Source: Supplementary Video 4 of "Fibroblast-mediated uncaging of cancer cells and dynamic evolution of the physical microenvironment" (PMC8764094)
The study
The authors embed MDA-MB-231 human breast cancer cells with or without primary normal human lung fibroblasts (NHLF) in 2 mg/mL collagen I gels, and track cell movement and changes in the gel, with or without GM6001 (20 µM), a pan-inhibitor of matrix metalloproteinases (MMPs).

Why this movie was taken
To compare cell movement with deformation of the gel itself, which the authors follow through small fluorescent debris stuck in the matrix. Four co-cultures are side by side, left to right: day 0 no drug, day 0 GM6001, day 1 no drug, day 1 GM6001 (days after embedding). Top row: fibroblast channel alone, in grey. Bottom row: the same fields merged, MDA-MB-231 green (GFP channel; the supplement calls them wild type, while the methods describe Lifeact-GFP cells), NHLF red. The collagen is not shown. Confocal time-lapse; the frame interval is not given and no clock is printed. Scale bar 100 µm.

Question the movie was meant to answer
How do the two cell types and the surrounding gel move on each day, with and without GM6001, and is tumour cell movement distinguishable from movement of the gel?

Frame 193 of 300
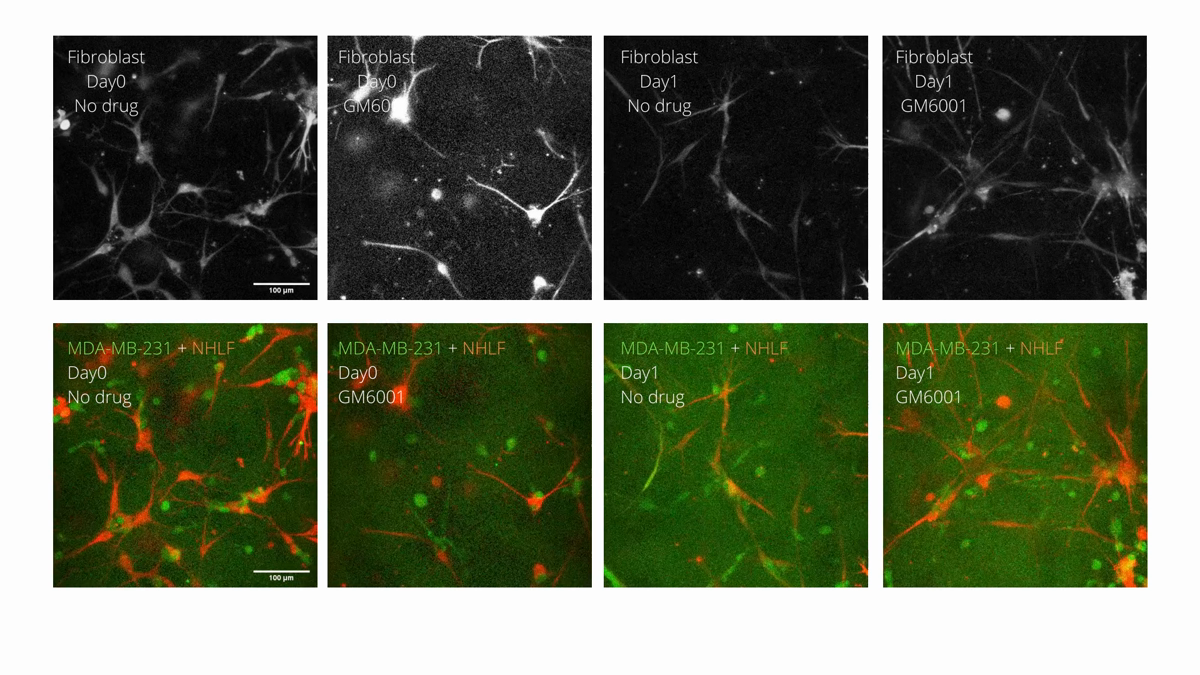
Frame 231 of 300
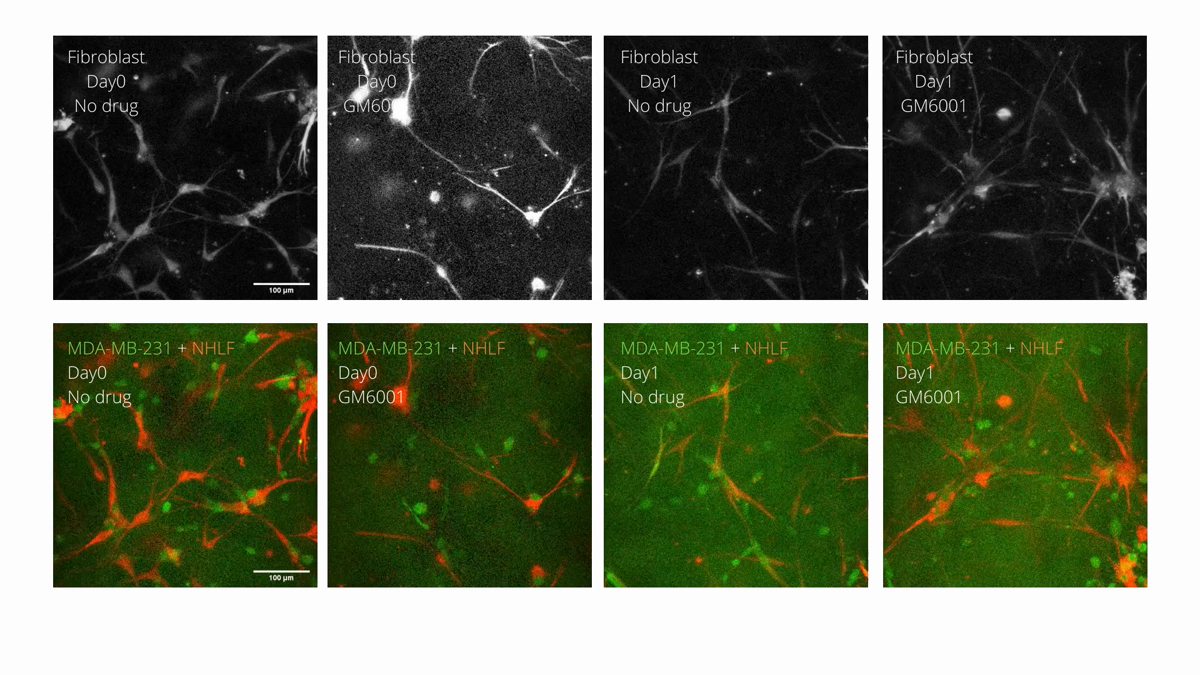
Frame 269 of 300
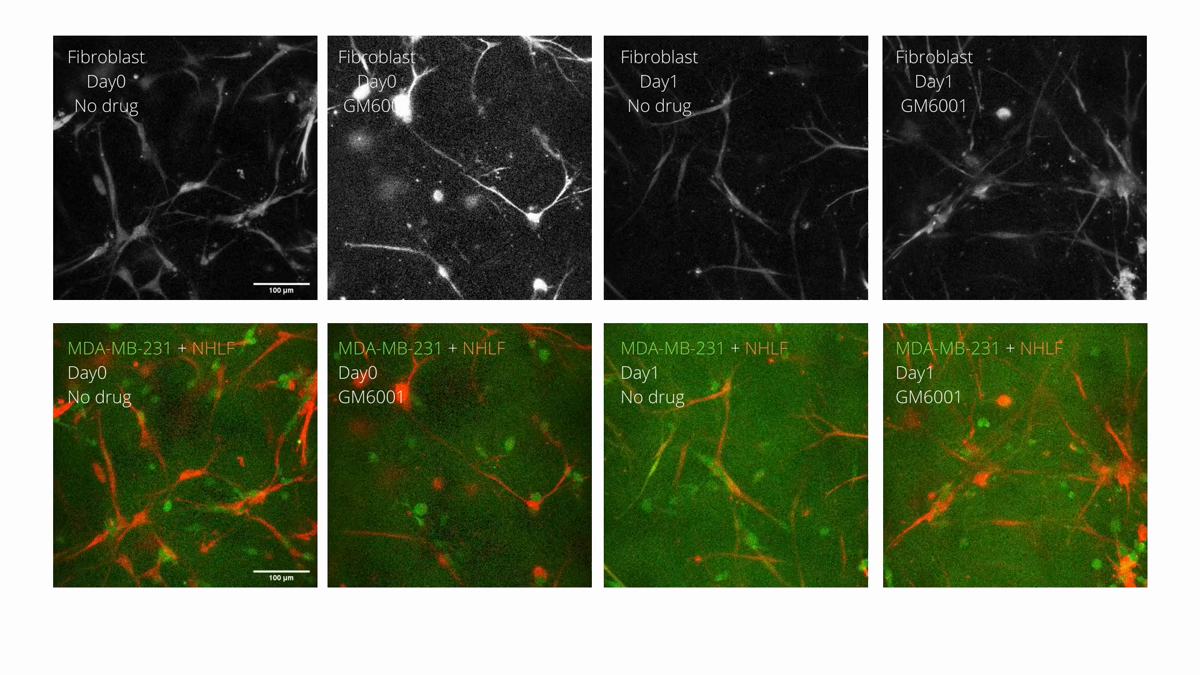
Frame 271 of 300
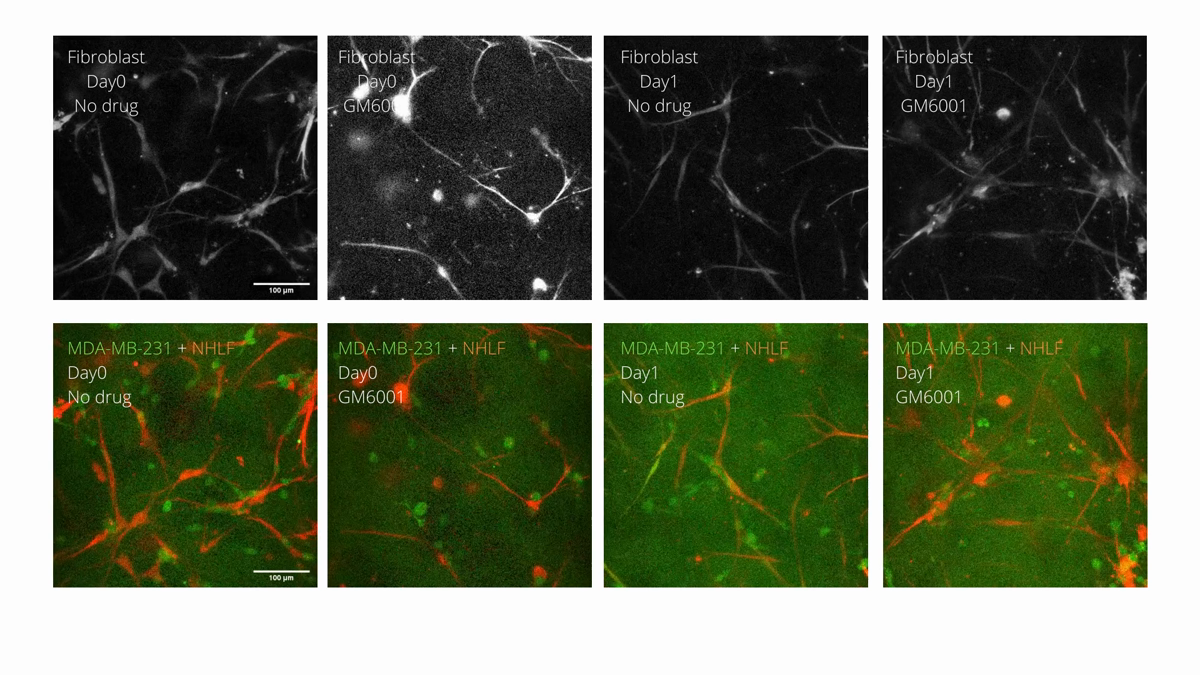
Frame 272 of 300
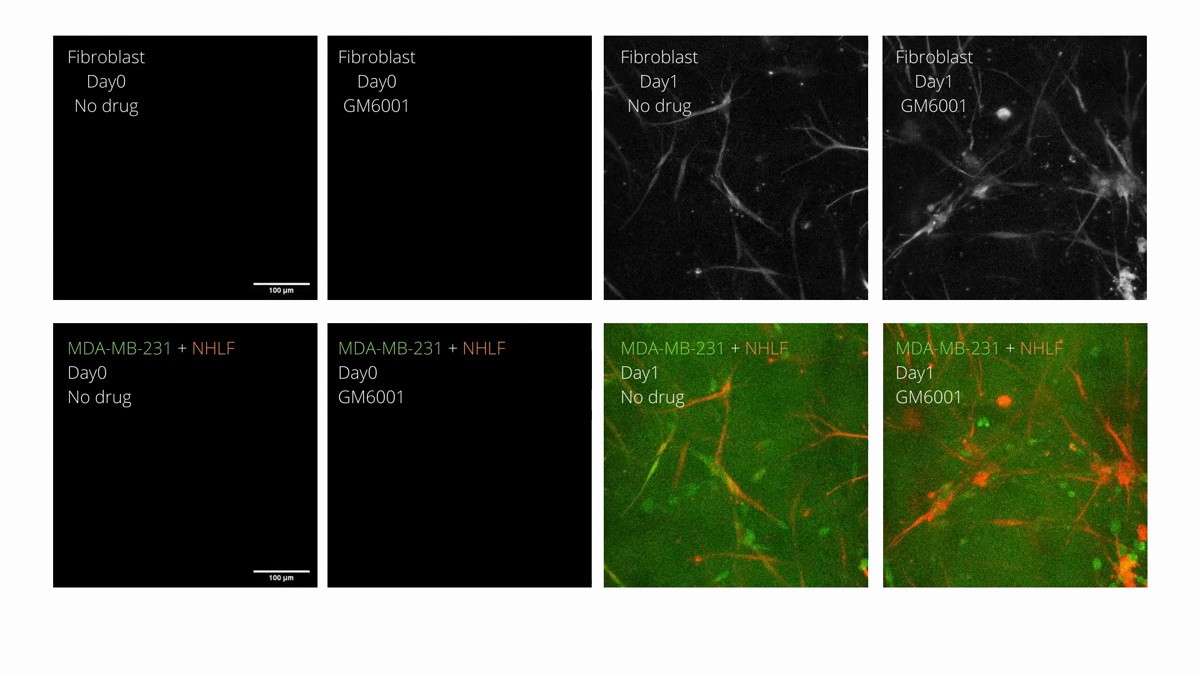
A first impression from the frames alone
Two fibroblasts extend processes toward each other and form a persistent bridge under MMP inhibition. Seen: a very fine process leaves the upper fibroblast by about frame 180 and runs toward the star-shaped cell, whose left arm reaches the other way. They meet or overlap by about frames 206-214, and the line lasts to the end of the recording without clear shortening. Inference: the mutual aim over such a distance suggests a guidance cue, perhaps collagen aligned by traction from both cells. Chance alignment and overlap in depth remain possible.

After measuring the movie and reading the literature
Two fibroblast arms pass; no lasting bridge
In one pair of lung fibroblasts in a collagen gel with an MMP inhibitor, two long arms grow toward each other but run past side by side, may touch for a while, and are apart again at the end, so the lasting bridge first reported is not there.

What cannot be tested comes first: depth, collagen and chance. The movie shows no collagen, the paper works on z-projected data, and this is one pair in one field, picked because it looked aimed. Any claim of guidance stays untested.

What is seen is simple. In the day 0 GM6001 panel a bright fibroblast at upper left grows a hair-thin process toward a star-shaped fibroblast about 300 um away, while the star's left arm grows the other way. The fine process advances at 1.45 um per frame, far more than gel drift. So the opposed growth is real.

The mutual aim is coarse. From frame 165 to 200 the process heads at 22-28 degrees while the star's tip lies at 38-59 degrees; extended straight, it would miss that tip by 15-32 um, and the miss is not corrected as the gap closes. This replaces a wrong figure in my first submission. Consistent with it, the two arms then run past each other as separate lines 7-14 um apart for most of their overlap.

Whether they touched is open. Around frames 225-230 the dark valley between them is shallow, and the path from one to the other is brighter than the path to a third, horizontal process that the upper process also seems to reach. A dim link toward that third process opens by about frame 250, and a bright bead draws back about 32 um toward the upper cell without the star's arm dimming. At frame 270 the upper process and star's arm are separated by background, although a winding path through other processes cannot be excluded. A lasting, unshortened bridge is therefore not supported.

The setting is not special. In the same field some arms grow long without meeting a visible cell, another pair seems to meet, part and meet again, and untreated fibroblasts also form linked or crossing processes. SI Video 1 shows converging processes; Videos 2 and 3 cannot test it.

SI Fig. 5a shows this very field shortly before the encounter, used only to track debris; neither text nor viewed figures discuss the processes. The nearest opened paper shows endothelial cells extending toward each other through matrix forces. What remains is one further, ordinary example of fibroblast outgrowth in a crowded gel.

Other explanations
1. Guidance by collagen strained or aligned between the cells (first reader): about 20%. For: opposed growth, contractile cells, precedents. Against: heading off the tip bearing by 15-19 deg at 165-194 and more later, no correction of the miss as the gap closes from 46 to 18 um; collagen not shown; n = 1, chosen after the fact.
2. Contact-induced stalling or withdrawal: about 10%. For: the star tip stalls near x = 126-132 and the bead withdraws. Against: 1 event, no control for spontaneous withdrawal.
3. Drift, bleaching or repeated frames: under 5%.
Separate question, whether upper process and star arm ever touched: about even. Overlap in depth is favoured by the projected data: Methods use z-projected time-lapses and SI Fig. 5a shows this field in a window whose title appears to read 'STD' (standard-deviation projection is my inference). Touching is favoured by the shallow valley and bright path at 220-235.

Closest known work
Nearest, PMC10797481 (opened, passages): endothelial cells on deformable fibrous matrices extend and migrate toward each other before stable contact, linked to force-borne matrix displacement. Same: mutual extension before contact. Differs: endothelial cells, synthetic fibres, matrix imaged, many cells. What is left as new here is only 1 fibroblast pair in collagen under GM6001 that approaches and passes.
PMC10400639 (opened, passages): fibroblast pairs in 3D fibrin coupled through the matrix, with or without a visible band; process aim not measured.
PMC6478854 (opened, passages): contracting fibroblasts attract macrophages in collagen; alignment neither required nor sufficient.
PMC6342997 (opened, passages): tumour cells migrate along a network of fibroblast protrusions in collagen.
PMC2764386 (opened, passages): fibroblast protrusion and retraction pulls collagen early in contraction.
PMC11244807 (abstract only): model of dense aligned bands joining distant cells.

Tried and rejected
Heading in a check at frames 194-200 rejected: that ridge tracker stopped at x = 94, far short of the tip; replaced by a check, which reversed my first claim of agreement within 5 deg. Its predictor assumes a slope near 32 deg, so headings carry an error of several degrees. The fixed-threshold tip tracker failed; growth was taken from a baseline-subtracted kymograph. The path bottleneck exceeded empty-gel values even before contact (39 v 28-33 at frame 190), so it cannot prove joining, though its rise at 220-235 favours contact and is reported. No test of aim against chance (too few processes). No drug comparison: one field per condition. Second pair and no-drug panel judged by eye only.

